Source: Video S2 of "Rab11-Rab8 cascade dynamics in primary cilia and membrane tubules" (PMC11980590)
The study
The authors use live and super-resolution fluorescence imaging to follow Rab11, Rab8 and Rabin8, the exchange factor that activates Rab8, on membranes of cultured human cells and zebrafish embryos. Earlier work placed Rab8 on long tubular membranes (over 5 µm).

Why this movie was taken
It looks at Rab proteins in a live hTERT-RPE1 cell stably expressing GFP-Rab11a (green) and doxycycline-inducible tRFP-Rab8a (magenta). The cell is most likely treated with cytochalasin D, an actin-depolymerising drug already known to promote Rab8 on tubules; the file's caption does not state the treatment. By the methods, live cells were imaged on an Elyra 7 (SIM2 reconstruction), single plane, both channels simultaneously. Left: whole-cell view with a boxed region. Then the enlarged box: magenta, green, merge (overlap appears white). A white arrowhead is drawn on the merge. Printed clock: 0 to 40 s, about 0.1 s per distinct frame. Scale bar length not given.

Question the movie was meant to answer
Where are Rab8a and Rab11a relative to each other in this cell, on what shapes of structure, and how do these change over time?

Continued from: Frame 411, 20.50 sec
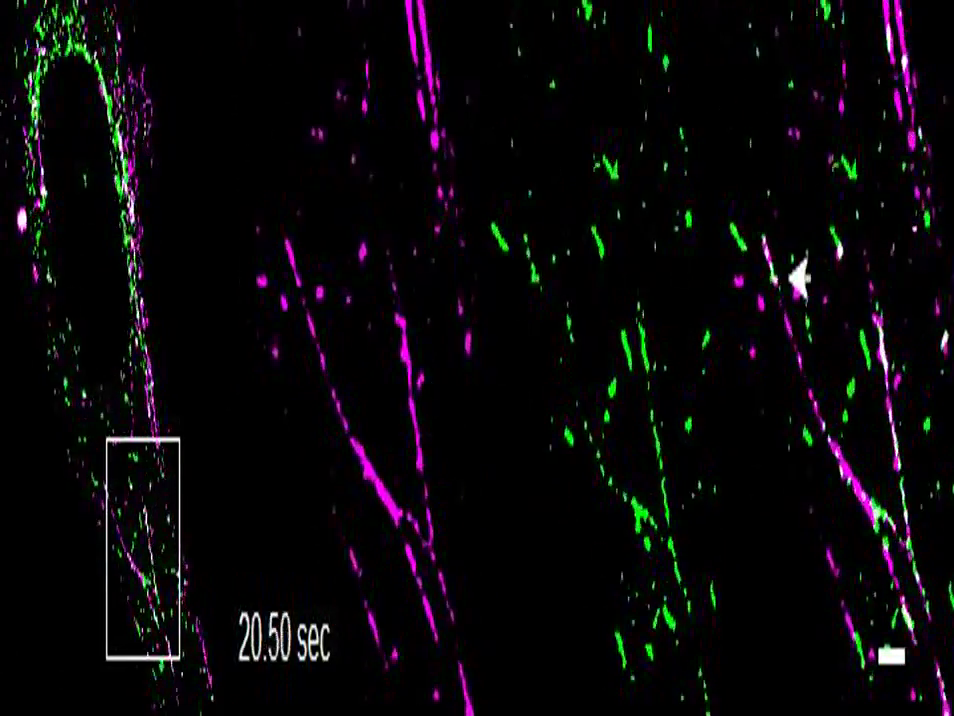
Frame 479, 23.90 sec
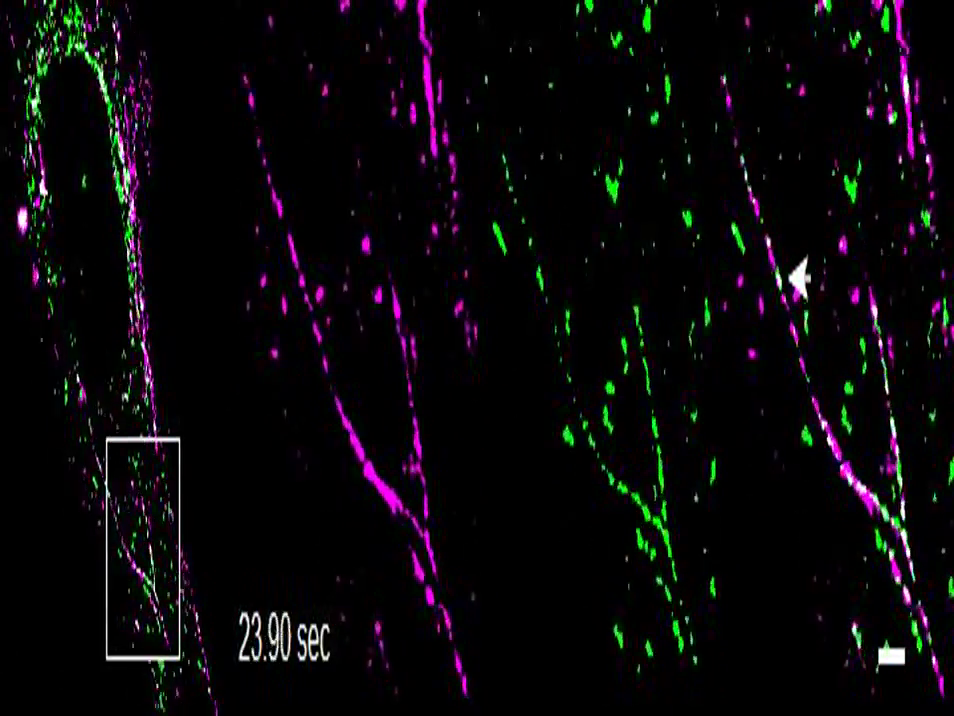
Rab8a drives or marks the side branch's longest advance toward the nucleus so far. Its tip moves almost steadily, with one short hesitation at about 22.1–22.4 s, and gains about a fifth of the enlarged region's length by 23.9 s. Rab11a follows close behind as beads overlapping Rab8a beside the arrowhead, and at moments, such as 23.7 s, reaches the thin leading stretch, which is otherwise mostly Rab8a; Rab11a at the very tip is probably not needed throughout. The thick Rab8a stretch keeps about the same length, so the new membrane need not come from it.

At the forked base, the compact Rab11a body loosens from about 22.2 s. By 23.9 s a beaded Rab11a line over Rab8a runs from the branch into the originally marked tubule, which favours a shared, branched membrane, although close docking remains possible. A remnant of the body stays beside the trailing strand, so it was not wholly drawn into that line.

The Rab11a rod touching a Rab8a punctum breaks up after 22.2 s, leaving Rab8a puncta without it: a transient contact. The neighbouring tubule's two Rab8a strands now appear as one, by merging, retraction or focus drift.

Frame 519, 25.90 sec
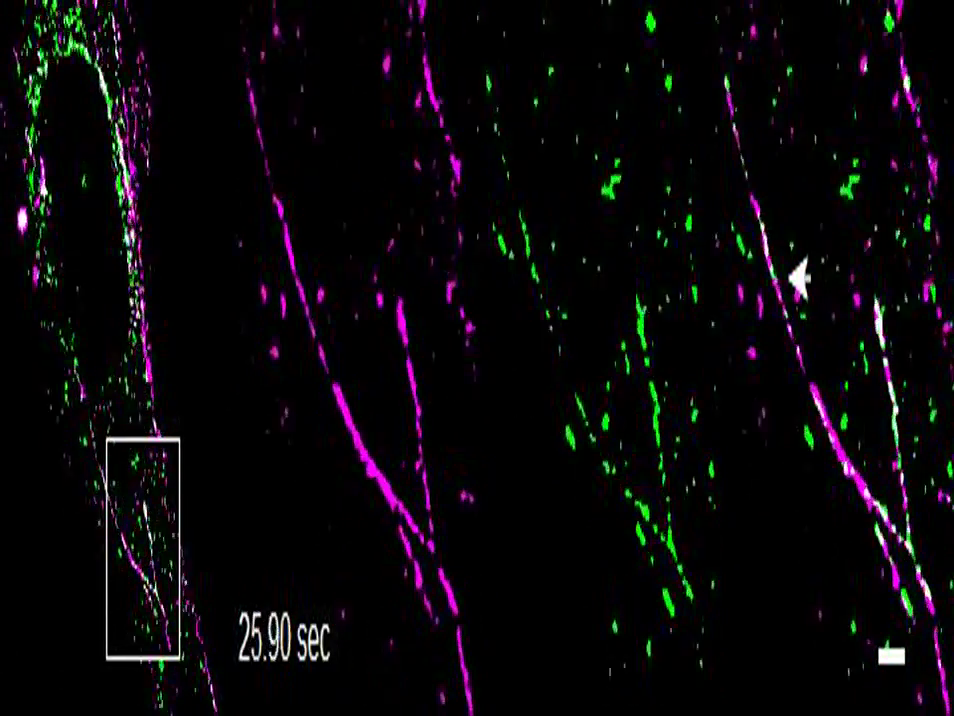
Rab8a consolidates behind the side branch's tip, with only modest net extension. The branch's curved, uneven thick stretch becomes longer, smoother and straighter, mostly after about 24.9 s, and the beaded part beside the arrowhead fills in by 25.9 s. Rising tension and redistribution of membrane or Rab8a would fit. The thick stretch spreads while the tip hardly advances, so coat build-up and tip extension are separate steps.

Rab11a beads beside the arrowhead are replaced by a rod overlapping Rab8a, clearest at about 25.2 s, while Rab11a over the thick stretch stays patchy. At the fork, Rab11a gathers at 24.2 s, breaks into beads, then lines the junction and the tubule beyond it at 25.6 s, consistent with a shared, branched membrane. The parallel Rab8a strand there, the trailing part of the rod that slid in, persists beside the stem with a Rab11a rod on it.

The originally marked tubule's nucleus-facing end draws back slightly and thickens, carrying both Rabs, probably by retraction. The neighbouring Rab8a tubule extends away from the nucleus, then abruptly thins, by Rab8a or membrane redistribution, or focus drift.

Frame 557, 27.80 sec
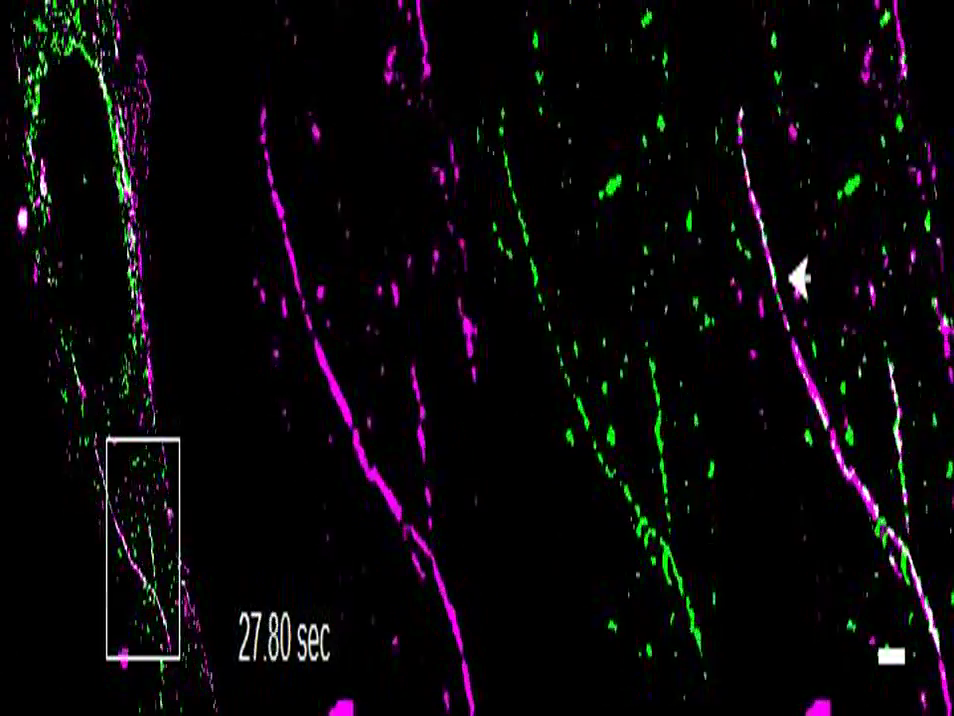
Rab8a joins the side branch to the stem beyond the fork as one continuous tubule, while the originally marked tubule shortens. The gap in Rab8a at the fork closes by about 27.5 s, and the branch's thick Rab8a stretch reaches farther toward the nucleus. Its tip wavers and ends slightly withdrawn, so coat can consolidate without tip advance. Rab11a extends along the leading part by about 27.2 s and lines most of it at 27.8 s, fitting spread along the membrane or fresh recruitment.

The original tubule draws back away from the nucleus, keeping both Rabs, although its Rab8a thins near the fork. Retraction is likely; membrane flow into the branch is a guess.

At the fork, Rab11a gathers at 26.6 s, then opens into patches. The parallel Rab8a strand and Rab11a rod shorten toward the fork after 26.8 s, consistent with retraction or incorporation. The neighbouring Rab8a tubule's nucleus-facing piece shortens, by retraction or focus drift. A large Rab8a structure without Rab11a, unidentified, enters the region from about 26.8 s.

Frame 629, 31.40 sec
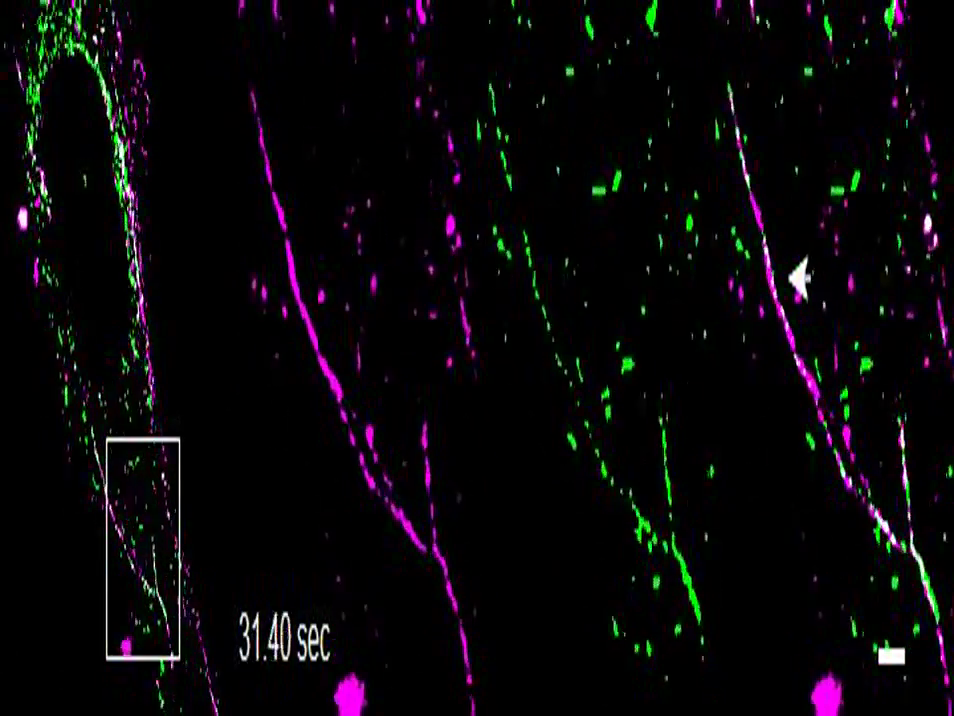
Rab8a's thick stretch on the side branch now looks like at least two tubules lying closely together. From about 29.0 s it opens into parallel strands; at 30.8 s one carries both Rabs and the other mainly Rab8a. By 31.4 s the latter is beaded and ends in a Rab8a swelling, as fission, retraction or partial focus loss would produce. The earlier thickening may therefore partly reflect bundling rather than more coat, as expected if a second tubule had slid in alongside.

The branch tip holds until about 30.8 s, then advances, while the thickest Rab8a stretch now lies nearer the nucleus, beside the arrowhead. Rab11a alternates between lines and beads there.

The original tubule shortens sharply between 28.4 and 29.0 s, then stabilises with both Rabs and runs into the stem, while the branch shows a slight gap. The parallel Rab8a strand beyond the fork is gone by about 29.0 s, completing its withdrawal. Rab11a concentrates beyond the fork and elongates along the stem, consistent with movement from the fork through shared membrane.

The neighbouring Rab8a tubule breaks into puncta after 29.0 s, by fragmentation or focus drift.

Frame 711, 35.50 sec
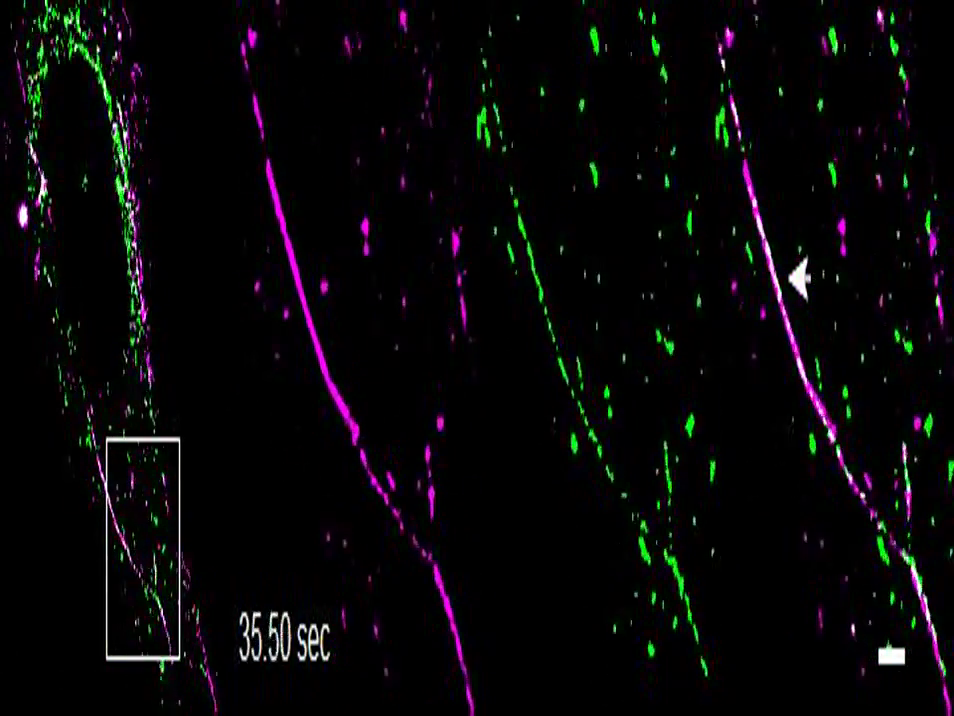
Rab8a drives or marks another quick advance of the side branch toward the nucleus, then builds up along the length behind its tip. The tip comes close to the edge of the enlarged region by about 33 s and then holds there, with a Rab8a swelling beside it. The parallel strands draw together by about 33.4 s, and the thick Rab8a stretch becomes longer and smoother by 35.5 s, through closer bundling, merging or added coat. Rab11a lines much of it from 32.1 to 34.2 s, then beads again, once more the less stable partner.

At the fork, both Rabs bridge branch and stem through a sharp bend by 32.1 s, closing the earlier gap and supporting shared membrane. From about 35.0 s Rab8a around the fork thins into beads on both the branch and the original tubule, and by 35.5 s the bend has eased. The original tubule's Rab8a then ends short of the stem, but a thin Rab11a line still spans the gap, so the membrane probably remains connected and Rab8a has thinned or left the focal plane there. The Rab11a body at the fork stays in place beside the bend.

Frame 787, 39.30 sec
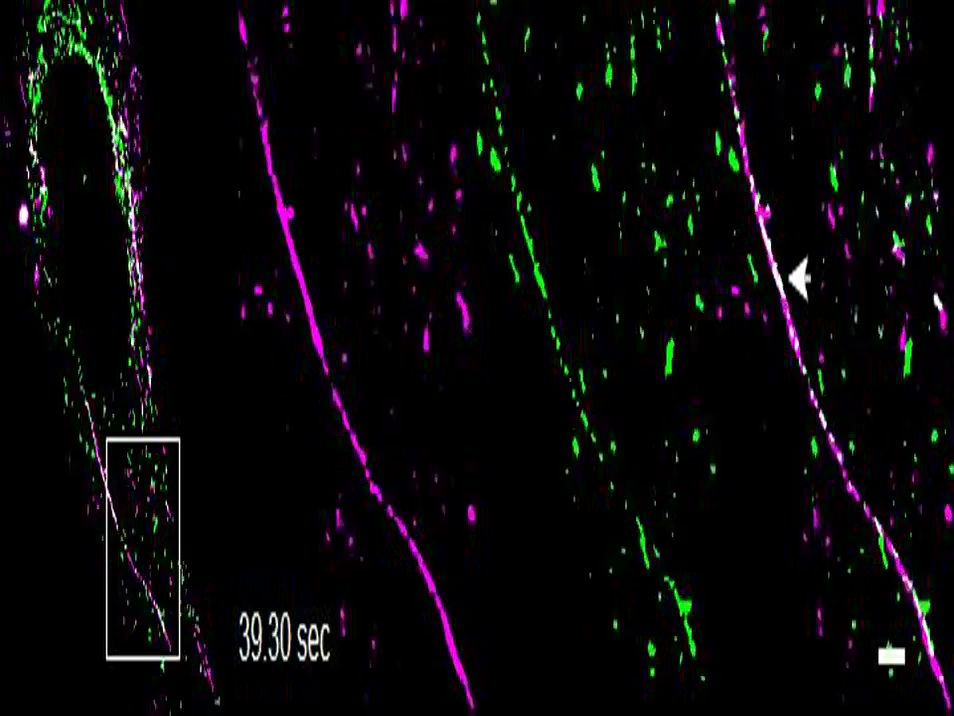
Rab8a now runs as one smooth tubule from the stem into the side branch, after the original tubule is lost. At 36.2 s that tubule is still a Rab8a line carrying Rab11a and meeting the stem. It then shortens toward the fork, mostly between 37.0 and 38.0 s, leaving at most puncta. Retraction fits best. Where its membrane goes is less clear: at 37.6 s its Rab11a runs on into the stem, but at 37.8 s its last Rab8a stretch bends continuously into the branch. Both Rabs thicken on the stem beside the fork by 38.0 s, so some may have drained there. The sharp corner at the fork eases at the same time and becomes a gentle curve by 39.3 s, suggesting release of a sideways pull.

Rab11a at the fork then shrinks to patches, one jutting sideways, while Rab8a stays continuous. On the branch, Rab11a gathers into a rod beside the arrowhead and stays beaded elsewhere. The thick Rab8a stretch slims near the fork, consistent with coat shifting nucleus-ward or bundled strands separating. A Rab11a rod beside the arrowhead stays separate throughout, so proximity alone does not bring incorporation.

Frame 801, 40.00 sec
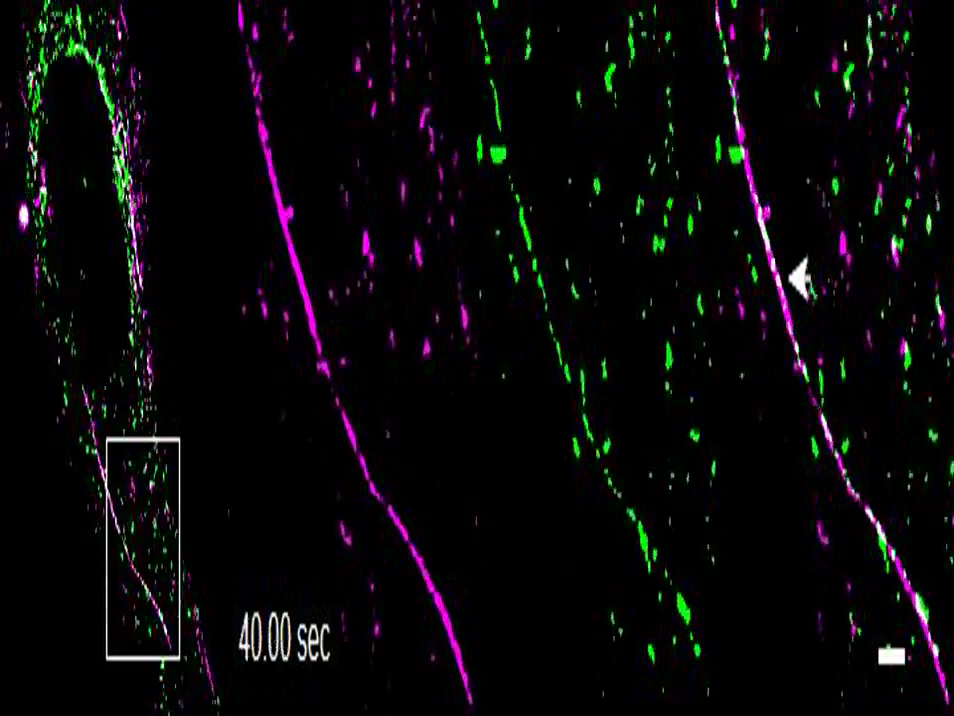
Rab8a holds the long tubule as a continuous coat while Rab11a keeps rearranging along it, so the difference in stability persists to the end of the movie. The tubule's course hardly changes over these 0.7 s, suggesting that it has settled since the original tubule was lost. A small Rab8a side bud with little Rab11a stays in place on the branch, so it is neither travelling nor visibly pinching off.

Rab11a beside the arrowhead goes from a rod to shorter pieces, still over Rab8a. Nearer the nucleus, a Rab11a body lying against the tubule becomes broad and compact by 39.8 s without gaining Rab8a, consistent with docking rather than fusion. The separate rod beside the arrowhead breaks into puncta, again without joining. At the fork, the jutting Rab11a patch rounds up, probably as a membrane domain or docked endosome.

Overall, shared bends and retractions favour one Rab8a tubule carrying changing Rab11a segments, alongside independent Rab11a carriers; fusion itself was never resolved.

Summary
Rab8a forms a long-lived coat on tubular membranes that keep remodelling, while Rab11a occupies changing segments of them and also rides separate carriers. In earlier work, Rab11 recruits Rabin8, which activates Rab8 (PMC3555711); neither activation nor the probable microtubule tracks are visible here.

At 0 s, Rab8a lines several thin tubules, and Rab11a overlaps parts of them. From 2 to 10 s, both Rabs follow the marked tubule as it bends and straightens, and Rab11a structures gather at its nucleus-facing end. A Rab8a side branch is evident by 7–9 s. A separate thick Rab8a rod with almost no Rab11a slides toward the nucleus as a unit and lines up with this branch at about 11 s, beside a Rab11a body that hardly moves. The combined branch slides until about 14 s, then extends at its tip, quickly at 15–16.4 s and 19.7–24 s, with Rab11a following mostly as beads. By about 27.5 s it joins the stem continuously. Its tip draws back a little, holds from 28 to 31 s, and nears the edge of the enlarged region by 33 s. The original tubule shortens in steps and is lost by about 38 s, probably by retraction. By 40 s one long Rab8a tubule remains, still carrying patchy Rab11a.

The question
The movie answers partly. It clearly shows Rab8a and Rab11a overlapping along long, thin tubules (0, 8.8, 27.8 and 40 s), with Rab8a more continuous and Rab11a alternating between lines and beads. Rab11a also occupies puncta and short rods without Rab8a, and some Rab8a stretches carry little Rab11a (the sliding rod, and the thick branch at 17.8 s). Over time the tubules slide, extend, branch and shorten, while the overlap is repeatedly lost and regained. Shared bending (2–4.5 s) and retraction (36–38 s) favour one membrane, but close docking and fusion cannot be separated. In the paper's companion movie, laid out in the same way and perhaps the untreated cell, Rab8a in the enlarged region is only puncta and short rods; its treatment is not stated here. In HeLa cells, related Rab8-positive tubules are induced by cytochalasin D, are destabilised when microtubules are lost, and do not hold Rab11a stably (PMC7199855), which fits this cell. One plane, one cell and overexpressed Rabs limit conclusions about cause or drug effect.

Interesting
1. The branch grows toward the nucleus, partly by an arriving tubule and partly by tip extension. The sliding rod keeps its length while both ends move (about 7.4–10.4 s). Later the tip pauses (14.0–14.9, 17.9–18.8 and 28–30.8 s) and runs: a jump at 19.6–20.0 s, then an almost steady advance to 24 s at about 7% of the enlarged region's length per second. The mechanism is a guess: a motor such as dynein, or a growing microtubule tip. Imaging microtubules and EB3, with acute motor inhibition or nocodazole, would test this. Whether rod and branch fuse or only align needs volumetric imaging or photobleaching across the join.

2. Rab11a is less stable than Rab8a on the same tubule. From 33 to 40 s Rab8a covers about 92% of the branch and Rab11a about 67%; positions that are occupied remain so one second later in 94% and 72% of cases. I am fairly confident of the pattern, less of its cause: faster exchange, membrane domains or docked vesicles. Rab8a is displayed brighter and is more often saturated, and weak signal can look beaded after SIM reconstruction, so part of the difference may be display. FRAP of each Rab, a membrane label, swapped fluorophores and correlative electron microscopy would help.

3. One tubule is lost as its branch takes over (26–38 s). Both Rabs thicken on the stem beside the fork as it shortens, but its last Rab8a stretch is continuous with the branch, so membrane may drain either way. Confidence is moderate for retraction, low for transfer. Photoactivating a membrane cargo on the shrinking tubule, with volumetric imaging to exclude focus drift, would test it.

